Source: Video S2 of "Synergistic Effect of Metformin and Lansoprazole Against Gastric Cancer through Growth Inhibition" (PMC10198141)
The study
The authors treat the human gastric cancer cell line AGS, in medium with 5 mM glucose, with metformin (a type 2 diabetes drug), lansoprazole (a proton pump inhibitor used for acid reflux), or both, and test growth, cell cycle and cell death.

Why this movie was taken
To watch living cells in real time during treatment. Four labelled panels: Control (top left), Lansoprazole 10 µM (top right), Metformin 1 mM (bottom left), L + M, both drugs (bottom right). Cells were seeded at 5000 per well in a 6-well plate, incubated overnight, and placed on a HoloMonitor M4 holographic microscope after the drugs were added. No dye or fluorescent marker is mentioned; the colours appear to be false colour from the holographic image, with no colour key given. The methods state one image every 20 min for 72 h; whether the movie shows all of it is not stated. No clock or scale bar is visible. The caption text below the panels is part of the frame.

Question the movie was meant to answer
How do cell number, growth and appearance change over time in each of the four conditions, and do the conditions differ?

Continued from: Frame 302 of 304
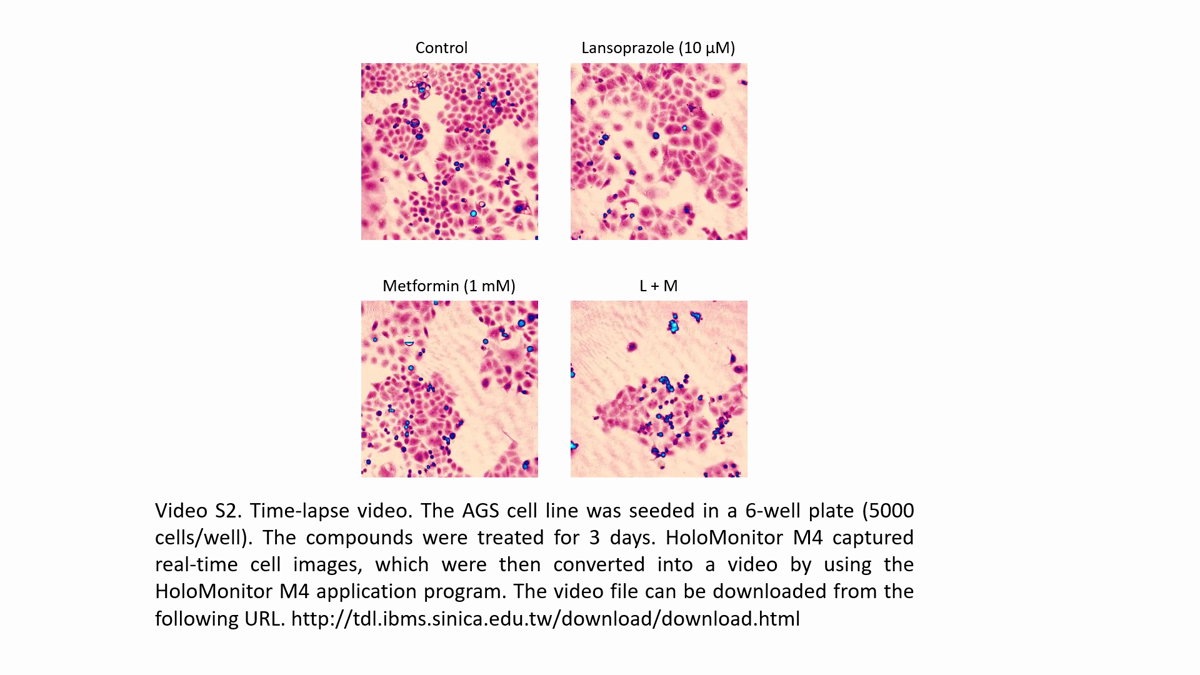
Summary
AGS cells form adherent islands that enlarge by division, respreading and crawling. Rounding accompanies both division and death; daughters that respread indicate division, while irreversible collapse suggests death. From frames 1 to 182, cells divided in every condition, and the combination grew in proportion almost as fast as the control. The combination then reached its greatest extent near frame 213, slipped back slowly to frame 248, lost its outlying groups by frame 282 and filled with dense bodies by frame 302. The 304 frames hold only 144 different images, each shown about twice. At the stated 20 min per image they cover about 48 h, placing frames 182, 248, 282 and 302 near 28, 39, 44 and 48 h. Spanning 72 h would need about 30 min per image and gives 43, 59, 67 and 72 h, so absolute timing is uncertain.

In other work, metformin limits mitochondrial respiration and kills cancer cells when glucose is absent [PMC4017650], and lansoprazole can reduce proton export [PMC10673543]. Together they may exhaust cells gradually, but this movie measures neither process.

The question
The movie answers partly, and the conditions diverge late. Between frames 1 and 182 cover roughly triples in the control (10 to 33% of the field), rises 2.8-fold under both drugs (10 to 29%), 2.4-fold under lansoprazole (16 to 37%) and 2.1-fold under metformin (17 to 36%). Control cells then keep growing and dividing to about 55%. Lansoprazole-treated cells level off near 43%, with many broad, thin cells and occasional fragmenting ones. Metformin-treated cells level off near 37% in compact islands that gain persistent dense bodies after about frame 266. Each single drug is therefore followed by a plateau, though crowding could contribute. Cells under both drugs plateau near 30%, then round up, collapse and fall to about 21% by frame 302, the clearest difference and the only net loss. One field per condition, unequal starts and no death marker leave the size and reproducibility of these differences open.

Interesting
First, small combination-treated groups collapse one after another after a long plateau, between about frames 254 and 300, each within about ten frames, before the main island's core thins. Local exhaustion or death signals passing between neighbours could explain this. Confidence is moderate for the pattern, low for the cause. ATP and pH sensors with a caspase reporter, plus replacing medium before collapse, would test it.

Second, a compact pair born from one division above that island spreads partly by frame 96, draws back into a doublet, and appears as one wider, thinner body from about frame 240, outlasting flat neighbours. It could be fused daughters, one survivor of a lost pair, or two tightly joined cells. Confidence is high that it never spreads as fully as island cells, low on its identity. Continuous tracking with nuclear and viability dyes would decide.

Third, lansoprazole-treated cells become broad and thin: area per detected cell is up about 20% by frame 80 and 55% by frame 302, against almost no change and then about 20% in the control. This could mean weaker cohesion, stronger spreading or enlargement. The combination shows a similar rise, which suggests a lansoprazole effect. Confidence is low to moderate, since detection merges crowded cells. Density-matched replicates measuring cell volume, DNA content and E-cadherin would separate these.

